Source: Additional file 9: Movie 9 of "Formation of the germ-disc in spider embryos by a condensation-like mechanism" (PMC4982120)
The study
The author films live embryos, stains cell outlines and injects inhibitors to ask how the germ-disc, the dense disc of embryonic cells on one side of the egg, arises from the early blastoderm. Single-cell migration, cell shape change and cell division are all considered.

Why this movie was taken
It is part of the cell-tracking work during germ-disc formation. It is a small cropped field of a living embryo, with no treatment mentioned, apparently in bright field at room temperature. Cell outlines are not visible in bright field; what can be followed is each nucleus with its attached perinuclear cytoplasm, surrounded by yolk. The yellow and red dots are tracking marks added to two nuclei, not fluorescent reporters. Single panel; one picture per minute; the printed clock runs from 0 to 315 min. No scale bar is given.

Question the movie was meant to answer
How do the two marked nuclei behave, in position relative to each other and in division, while the germ-disc forms?

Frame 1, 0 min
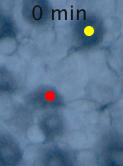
This is the early blastoderm of a spider embryo, a thin layer of cells over a large yolk mass. From other work on *Parasteatoda*, cleavage nuclei rise to the surface with their islands of cytoplasm and are enclosed by membrane early, giving broad, yolk-laden cells. Later, cells on one side become smaller and crowded to make the germ-disc, while the rest stay large and extraembryonic. Migration, shrinkage of the cell surface as yolk is lost, and division could each bring nuclei closer together, and tracking can help separate them: migrating cells might change neighbours, contracting cells should converge while keeping their arrangement, and dividing cells would add nuclei.

Here the blastoderm is still sparse. The perinuclear cytoplasm forms dark, soft-edged patches, most of them separated by wide stretches of pale yolk, with thin dark lines that are probably cytoplasm between yolk bodies rather than cell borders. One marked nucleus (A) sits alone in a large patch. The other (B) lies several patch widths away, close to an unmarked neighbour that could be its sister, though one frame cannot show this. Neither is visibly dividing, although the marks hide their centres. The gap between A and B is yolk-filled, so any approach should be easy to see.

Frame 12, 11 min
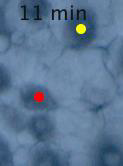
Both marked nuclei travel with their perinuclear cytoplasm in the same direction over these 11 minutes, steadily but faster in the first half, and they do not converge. The gap between A and B instead widens by roughly 4-5%, because B moves a little further. A's patch slides past the thin dark lines beside it, which shift less, so A is not simply being carried by drift of the whole embryo. Cytoskeletal repositioning of the nucleus and its cytoplasm within a yolk-filled cell, or movement of the surface layer over deeper yolk, could both explain this. Without cell outlines, it cannot be called cell migration.

B, its unmarked neighbour and the pale yolk body beside them move together with little change in spacing, suggesting local shared movement rather than rearrangement. The neighbour keeps a pale centre, probably an interphase nucleus, and neither marked patch splits. Crowding has not visibly begun.

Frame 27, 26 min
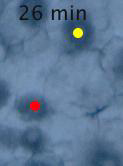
The surface layer keeps stretching slightly apart instead of condensing. A and B barely move until about 18 min, then both travel together in the direction from A's side toward B's neighbour. B covers about twice A's distance, so their gap widens by roughly 5%. The unmarked neighbour goes further still, and its spacing from B, nearly constant earlier, also grows modestly. Displacement that increases from A through B to the neighbour, with their arrangement kept, fits a sheet deforming together better than nuclei moving independently. The cause is probably uneven tension or contraction outside the field, though yolk movement beneath is also possible.

A now moves almost in step with the thin dark lines nearby, so its earlier slide past them was not sustained and is weaker evidence for independent repositioning. B's cytoplasm stays one oval patch and the neighbour keeps its pale, probably interphase nucleus. Neither marked nucleus visibly divides, and neither convergence nor crowding has started here.

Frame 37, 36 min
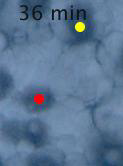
The surface layer reverses direction: both marked nuclei and their cytoplasm now travel from the unmarked neighbour's side toward A's side. A leads slightly from 28 to 31 min, both pause, then B catches up in the last few minutes. The A-B gap therefore widens slightly and closes again, ending about 2-3% narrower than at 26 min. B's neighbour moves further than B, and their spacing shrinks modestly. The earlier gradient of displacement now runs backwards, so the stretching was at least partly reversible. It was probably passing strain, from fluctuating contraction or yolk movement beneath, rather than the start of lasting spreading.

The patches keep their arrangement, as expected if they are carried together. However, A shifts sideways relative to the thin line beside it, so the layer does not move as one rigid piece. Both marked patches stay single, and the neighbour keeps its pale nucleus, giving no sign of division. This small approach cannot yet be called germ-disc condensation.

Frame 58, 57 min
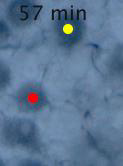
The marked nuclei make their first clear approach: A and B end about 7% closer than at 36 min. Both travel with their cytoplasm roughly across the line joining them, mainly between 40 and 50 min, and A covers about twice B's distance. A then nearly stops and B slips slightly back, so the gap stops closing. A also outpaces the thin line beside it and pulls away from it, reviving the case for local repositioning over a uniformly moving layer.

B and its neighbour separate modestly, so the field is not shrinking evenly. Uneven cell-surface contraction, nuclear repositioning or cell movement could each explain this; cell borders would be needed to decide. B's patch becomes rounder and the neighbour's two-lobed cytoplasm more compact, possibly as cytoplasm gathers around the nucleus.

Neither marked patch splits. A more distant unmarked island, across the yolk from B, fades from about 48 min as the sharp dark rim of a large, rounded, pale yolk body moves across it. Its pale nucleus stays visible while the cytoplasm around it is being covered, then dims. The yolk body is therefore probably overriding the island, or the island slipping beneath it, rather than its nucleus entering mitosis; no daughters are seen.

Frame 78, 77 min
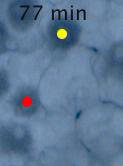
The surface layer carries A and B together with almost no further condensation: their gap closes by only about 1%, within tracking scatter, so the approach seen before 57 min has stalled. Until about 67 min both travel with their cytoplasm from A's side toward B's neighbour. Both then turn sideways, away from the thin line beside A. Because they share the turn and cover nearly equal distances, and B's neighbour follows closely, a common pull or flow in the layer is more likely than two nuclei steering independently.

The layer is still not rigid. A moves further from that thin line, most clearly by 60 min, probably because cytoplasm between yolk bodies shifts separately from the perinuclear islands. A's patch becomes rounder and denser, leaving a faint tail toward the yolk body between A and B, as if cytoplasm were gathering around its nucleus; a focus change could contribute. Both marked patches stay single and the neighbour keeps its pale nucleus, so there is no visible division.

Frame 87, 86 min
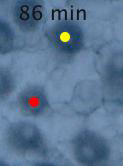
The stalled approach resumes: A and B end about 6% closer than at 77 min, mostly after 82 min. B travels furthest, toward A's side of the field, while A moves less and obliquely toward B's side. B's neighbour keeps pace with B at nearly constant spacing, so local arrangement is kept as this stretch narrows. That fits contraction of the surface layer, though coordinated migration could look the same without cell outlines.

A nucleus also comes into view across the yolk from B. Between 78 and 82 min, as the rim of the rounded yolk body there fades, its cytoplasm emerges as a diffuse patch, then sharpens into a dark ring around a pale, probably interphase nucleus. It lies close to where that yolk body covered an island earlier, so it is probably the same island uncovered again, by yolk sliding off or by the nucleus rising, rather than a new one. No patch splits beside it. The thick dark lines between yolk bodies thin, and new rounded outlines appear, as if yolk is rearranging; a focus shift may contribute. Neither marked patch divides.

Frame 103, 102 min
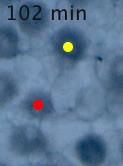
The surface layer resumes condensing: A and B end about 9% closer, in a short step before 89 min and a larger one after 99 min, with little change between. Part of the last step may be mark placement, because A's mark shifts within its patch. Both nuclei travel toward B's neighbour's side, A about twice as far as B, and the neighbour moves least while keeping its place beside B. This falling gradient with arrangement kept fits shortening of the layer, probably by cell-surface contraction. A also outpaces the thin dark lines beside it, so nuclear repositioning may contribute.

The nucleus that recently appeared across the yolk from B loses its pale centre by about 94 min, and its cytoplasm becomes a smaller, darker, rounder patch. It may be entering mitosis, with nuclear envelope breakdown; B's neighbour keeps its pale nucleus, so a general focus change is less likely, though local sinking is possible. No daughters have appeared, and neither marked patch splits.

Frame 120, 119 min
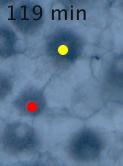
The condensing pauses again by the tracking marks: the A-B gap fluctuates by a few percent and ends only about 1% shorter. B's mark sits off-centre in its patch by 119 min, so the cytoplasmic islands may be slightly closer than the marks suggest. Both nuclei drift slowly toward B's neighbour's side until about 113 min, then move together, faster and sideways, away from the thin line beside A. B's neighbour and the nucleus across the yolk shift the same way, while that thin line moves less. A shared pull on the surface layer is therefore likelier than independent steering.

The neighbour's cytoplasm becomes rounder around its persistent pale nucleus, perhaps gathering as yolk is displaced. A thin dark line sharpens along the yolk body between A and B; it may be cytoplasm squeezed at the yolk margin, or simply better focused.

The nucleus I suspected of entering mitosis produces no daughters; its compact patch broadens and softens after 110 min, so sinking and refocusing now seem at least as likely. Neither marked nucleus divides.

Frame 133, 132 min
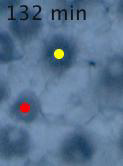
The surface layer again carries its nuclei as a group, with little condensation: A and B end only about 1-2% closer, near tracking scatter. Both continue sideways until about 126 min, then turn toward B's neighbour's side, A moving slightly further in that phase. The neighbour keeps its place beside B, and the thin dark line beside A now travels almost in step with A. Nuclei, cytoplasm and yolk margin moving together fits a shared pull or flow better than independent migration, and suggests that A's earlier slippage past this line is intermittent.

B's flattened patch becomes rounder from about 128 min and sits more evenly around its mark, probably as cytoplasm gathers around the nucleus, though focus may contribute.

The nucleus across the yolk regains a small, off-centre pale area from about 126 min, without any daughters. This further weakens my suggestion of mitosis and favours an interphase nucleus that sank or tilted out of focus. Neither marked nucleus visibly divides.

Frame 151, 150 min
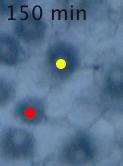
The surface layer resumes condensing in two steps. The marks on A and B end about 9% closer, roughly half of it by 138 min and the rest between 141 and 144 min, with little change afterward. A's mark ends off-centre, toward B's side of its patch, so the cytoplasmic islands approach less than 9%. Either A's nucleus shifts within its cytoplasm, or the mark was placed differently.

B also ends slightly nearer its neighbour, and that neighbour slightly nearer the nucleus across the yolk, while all keep their arrangement. Much of the travel is shared, and A's patch moves nearly in step with the thin dark line beside it. Shortening along several directions with no neighbour exchange fits cell-surface contraction better than individual migration, though borders remain unseen.

The nucleus across the yolk recovers a distinct pale centre from 141 min, so my earlier suggestion of mitosis there was probably wrong. Neither marked patch splits, so division does not explain this approach.

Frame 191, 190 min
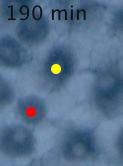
The surface layer condenses more strongly than in any earlier interval: the marks on A and B end about 15% closer. They approach gradually until about 163 min, pause, then step closer between 170 and 177 min, with little change afterward. The cytoplasmic islands themselves approach by about 13%, more of it before 163 min than in the later step, so the approach is real. Part of that later step is only a mark or nucleus shifting within its patch, and A's mark again ends off-centre toward B's side.

The condensation now clearly reaches beyond this pair. The nucleus across the yolk from B moves toward A, and an unmarked island beyond A's thin dark line shifts inward, showing a pale, probably interphase nucleus. B and its immediate neighbour do not approach, so shortening is uneven. Kept neighbour order favours contraction of cell surfaces, though coordinated migration remains possible without borders.

Several thin lines between yolk bodies fade, perhaps as yolk sinks or cytoplasm withdraws, or through a focus change. Neither marked patch splits, so the approach proceeds without visible division.

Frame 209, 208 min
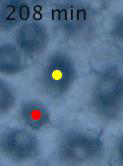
The surface layer keeps condensing: the marks on A and B end about 8-9% closer. Nearly all of this happens by about 199 min, after which the gap fluctuates by a few percent. A advances toward B's side while B shifts obliquely into the yolk-filled space between A and the nucleus across the yolk. A's patch becomes rounder and more centred on its mark, so this time the cytoplasm follows the nucleus and the approach is probably real.

Shortening remains uneven. The two islands behind A follow at nearly constant spacing, and B's neighbour also keeps its distance from B, whereas B and the nucleus across the yolk come slightly closer. Neighbour order is unchanged, which fits unequal contraction of cell surfaces, though coordinated migration cannot be excluded without borders.

A thin dark line sharpens beside the nucleus across the yolk, and a rounded yolk outline appears near the island beyond A, so the earlier fading of such lines was not lasting. Neither marked patch splits, and B's neighbour keeps its pale, probably interphase nucleus.

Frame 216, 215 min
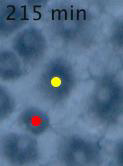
The surface layer mostly carries its nuclei together in this interval, with little further condensation. A and B travel with their cytoplasm toward B's neighbour's side, covering most of the distance between 209 and 212 min and then slowing. Their gap fluctuates by a few percent and ends about 3% shorter, too little to separate from tracking scatter. B's neighbour keeps pace with B, and the islands behind A and the nucleus across the yolk shift the same way, the latter somewhat less. This shared motion, with neighbour order unchanged, suggests a common pull on the layer or flow beneath it rather than independent migration.

B's cytoplasm becomes rounder and more compact, perhaps gathering around its nucleus. The islands behind A and the one beyond A's thin dark line show clearer pale centres by the end, probably interphase nuclei coming into better focus or nearer the surface. Neither marked patch splits, and no other island visibly divides.

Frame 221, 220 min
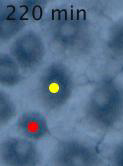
The surface layer keeps carrying its nuclei as a group, without condensing further. A and B travel with their cytoplasm toward B's neighbour's side by almost equal distances, in small, uneven steps, and their gap stays the same within about 1%. B's neighbour, the two islands behind A and the island beyond A's thin dark line shift in much the same direction with their order kept, so a common pull on the layer or flow beneath it remains likelier than independent migration.

B's lopsided cytoplasm becomes rounder and more evenly centred on its mark, mostly between 217 and 219 min, probably as cytoplasm redistributes around the nucleus, though the mark may also be better placed. Rounding can precede mitosis, but the mark hides the nucleus and no daughters appear.

The thin dark line beside the nucleus across the yolk bends into a hook and moves less than the islands, suggesting that yolk margins still deform separately. Neither marked nucleus visibly divides, and several unmarked islands keep pale, probably interphase nuclei.

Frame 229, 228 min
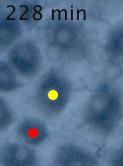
The surface layer keeps carrying its nuclei together toward B's neighbour's side, with only a hint of further condensation. A and B hardly advance until about 225 min, apart from small back-and-forth steps in B's mark, then both move faster, B mainly in the last minute. Their gap ends about 2-3% shorter, within tracking scatter.

The displacement is graded along the direction of travel: the nearer island behind A moves furthest, A and B cover slightly less, and the nucleus across the yolk moves least. With neighbour order unchanged, this fits a sheet being pulled or flowing while it shortens slightly, though coordinated migration remains possible without borders.

The pale centre in that island behind A becomes fainter, probably because the nucleus tilts or sinks; earlier pale centres here faded and returned without division. Both marked patches stay single, with no daughters visible, and the island beyond A's thin dark line keeps its pale, probably interphase nucleus.

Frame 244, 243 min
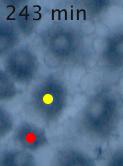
The surface layer keeps carrying its nuclei toward B's neighbour's side, but A and B gain no lasting closeness. Their gap swings by about 5% as B's mark steps back and forth, and it ends within about 1% of its starting value. B's neighbour seems to share some of these steps, so local strain fluctuation is possible as well as mark placement.

Condensation continues more clearly behind A. The two islands there travel slightly further than A and end roughly 5% closer to it, while the island beyond A's thin dark line lags and A draws away from it. Shortening in one direction with slight stretching in another, and no neighbour exchange, fits unevenly contracting cell surfaces, though coordinated migration could look similar without borders.

The nearer island behind A regains a faint pale centre, supporting my view that its nucleus had only tilted or sunk. The farther one shows a sharper pale, probably interphase nucleus. Neither marked patch divides.

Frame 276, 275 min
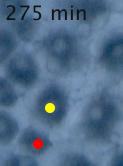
The surface layer resumes condensing between A and B. Their marks end about 11% closer: the gap narrows before 248 min, holds until about 259 min, then closes further until 270 min before partly reopening. B's mark finally sits off-centre in its patch, but mostly across the line joining the pair, so the cytoplasmic islands approach almost as much, by about 9%, and the shortening is real.

A and the island beyond its thin dark line also come roughly 5% closer, reversing their earlier separation. The two islands behind A do not follow: A draws slightly away from both, so this stretch of the layer lengthens a little while the stretch ahead shortens. A and B shift sideways by about 254 min and return by 264 min, with unmarked islands showing similar motion, so this is probably passing strain or yolk flow beneath the layer. Unequal shortening with neighbour order kept still fits cell-surface contraction better than independent migration, although borders remain unseen.

No island visibly divides, and several keep pale, probably interphase nuclei, so crowding here proceeds without new nuclei.

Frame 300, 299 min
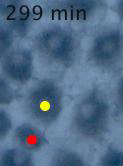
Condensation nearly stalls, and the surface layer mostly carries its nuclei together. The A-B gap fluctuates by a few percent and ends about 3-5% shorter, near tracking scatter, while the cytoplasmic islands approach by only about 1-2%. B's patch becomes rounder and more compact, perhaps as cytoplasm gathers around its nucleus.

After about 283 min the whole group drifts sideways, from the side of the island beyond A's thin dark line toward the opposite edge of the field. That island keeps pace with A, and a further island behind it drifts somewhat faster, while the nearest island behind A moves least. A's spacing from the two islands behind it hardly changes. The nucleus beyond the thin line ends about 7% closer to A, mostly before 283 min, but its cytoplasm follows by only about 2%; the nucleus is probably shifting within its own island rather than the sheet shortening there. Movement shared across the field with neighbour order kept fits a common pull on the layer or yolk flow beneath it, though coordinated migration could look similar without cell borders.

The unmarked islands around A keep pale, probably interphase nuclei, and no island visibly divides, so no new nuclei are added.

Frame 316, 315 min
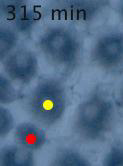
The surface layer ends the movie being carried back and forth rather than condensing further. A and B drift slowly sideways until about 310 min, then the whole field shifts back the other way: A moves furthest of the marked pair, B's island moves with it but somewhat less, and the unmarked islands around A keep pace. The A-B gap between marks fluctuates and ends about 4-5% wider, but the cytoplasmic islands do not separate, so this is not lasting stretching. Motion shared by all the islands suggests a passing pull on the layer or yolk flow beneath it. The islands behind A keep their distance from it.

The field is fuller than at the start because islands have entered from its edges, not because any followed island divided. Several unmarked nuclei keep pale, probably interphase centres, and neither marked patch splits.

The marked nuclei have roughly halved their separation over 315 min, in fits and starts, without visible division. With neighbour order kept, shrinking cell surfaces, probably as yolk is lost, remain my favoured explanation, but coordinated migration cannot be excluded without cell borders.

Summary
The early blastoderm is a thin cell layer over yolk. Each nucleus sits in an island of perinuclear cytoplasm, and in this field those islands crowd together without visible division. From 0 to 77 min, the layer mainly carries its nuclei sideways with reversible strains: the A-B gap widens by about 15% until 33 min, then closes again, so A and B are no closer at 77 min than at the start. Sustained condensation follows: their separation falls by about a quarter between 77 and 150 min, another quarter by 220 min, and about 14% more by 315 min, all of that last part before about 270 min. Steps alternate with pauses and shared drift. Other islands enter the field and yolk-filled gaps narrow, while tracked neighbours keep their order. I favour shrinkage of cell surfaces, probably as yolk leaves the superficial cells; the caption of a companion movie of a dye-labelled clone reports yolk being extruded from such cells. Unseen borders leave coordinated migration possible here, and this movie does not show where any yolk goes.

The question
The movie answers clearly how the marked nuclei move relative to each other: they converge to about half their original separation. The frames at 0 and 77 min show no net approach; those at 150, 220 and 315 min show progressive approach. Off-centre marks do not explain it, because the cytoplasmic islands themselves also halve their spacing between 77 and 315 min. On division, neither marked patch splits, and each remains one island at 315 min, although the marks hide the nuclei. In a companion whole-embryo tracking movie, divisions are easy to see and some germ-disc lineages go several hours between them, so five hours without one is plausible. Division therefore does not bring this pair together. The mechanism is only partly answered: kept neighbour order favours collective contraction over independent migration, but cell borders and the germ-disc's edge are not visible.

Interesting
1. Condensation is directional. From about 190 to 315 min, A and B close by about a quarter, A and the island beyond its thin line by only 8-15%, and A and the nearest island behind it hardly at all. Tension or cell shrinkage may be anisotropic. I am moderately confident, since surface curvature could foreshorten one axis. Whole-embryo tracking with membrane labelling and three-dimensional strain maps would test it.

2. Condensation is intermittent, with steps, pauses and reversals. Pulsed actomyosin contraction or yolk flow could cause this. I am confident of the unevenness, but not of the cause, and mark placement adds scatter. Live myosin and membrane imaging, with local myosin inhibition, could separate these.

3. Unmarked nuclei fade and return without daughters. One island is covered by a rounded yolk body from about 48 min, and a nucleus, probably the same one, is uncovered near 80 min; it then loses its pale centre near 94 min and regains it clearly by 141 min. Another fades and returns near 228-243 min. Nuclei may sink or tilt as cytoplasm and yolk rearrange, so a lost pale centre is poor evidence of mitosis here. Confidence is moderate for the yolk cover and low for the rest, because focus changes could look similar. Depth-resolved imaging of labelled nuclei and membranes would decide.

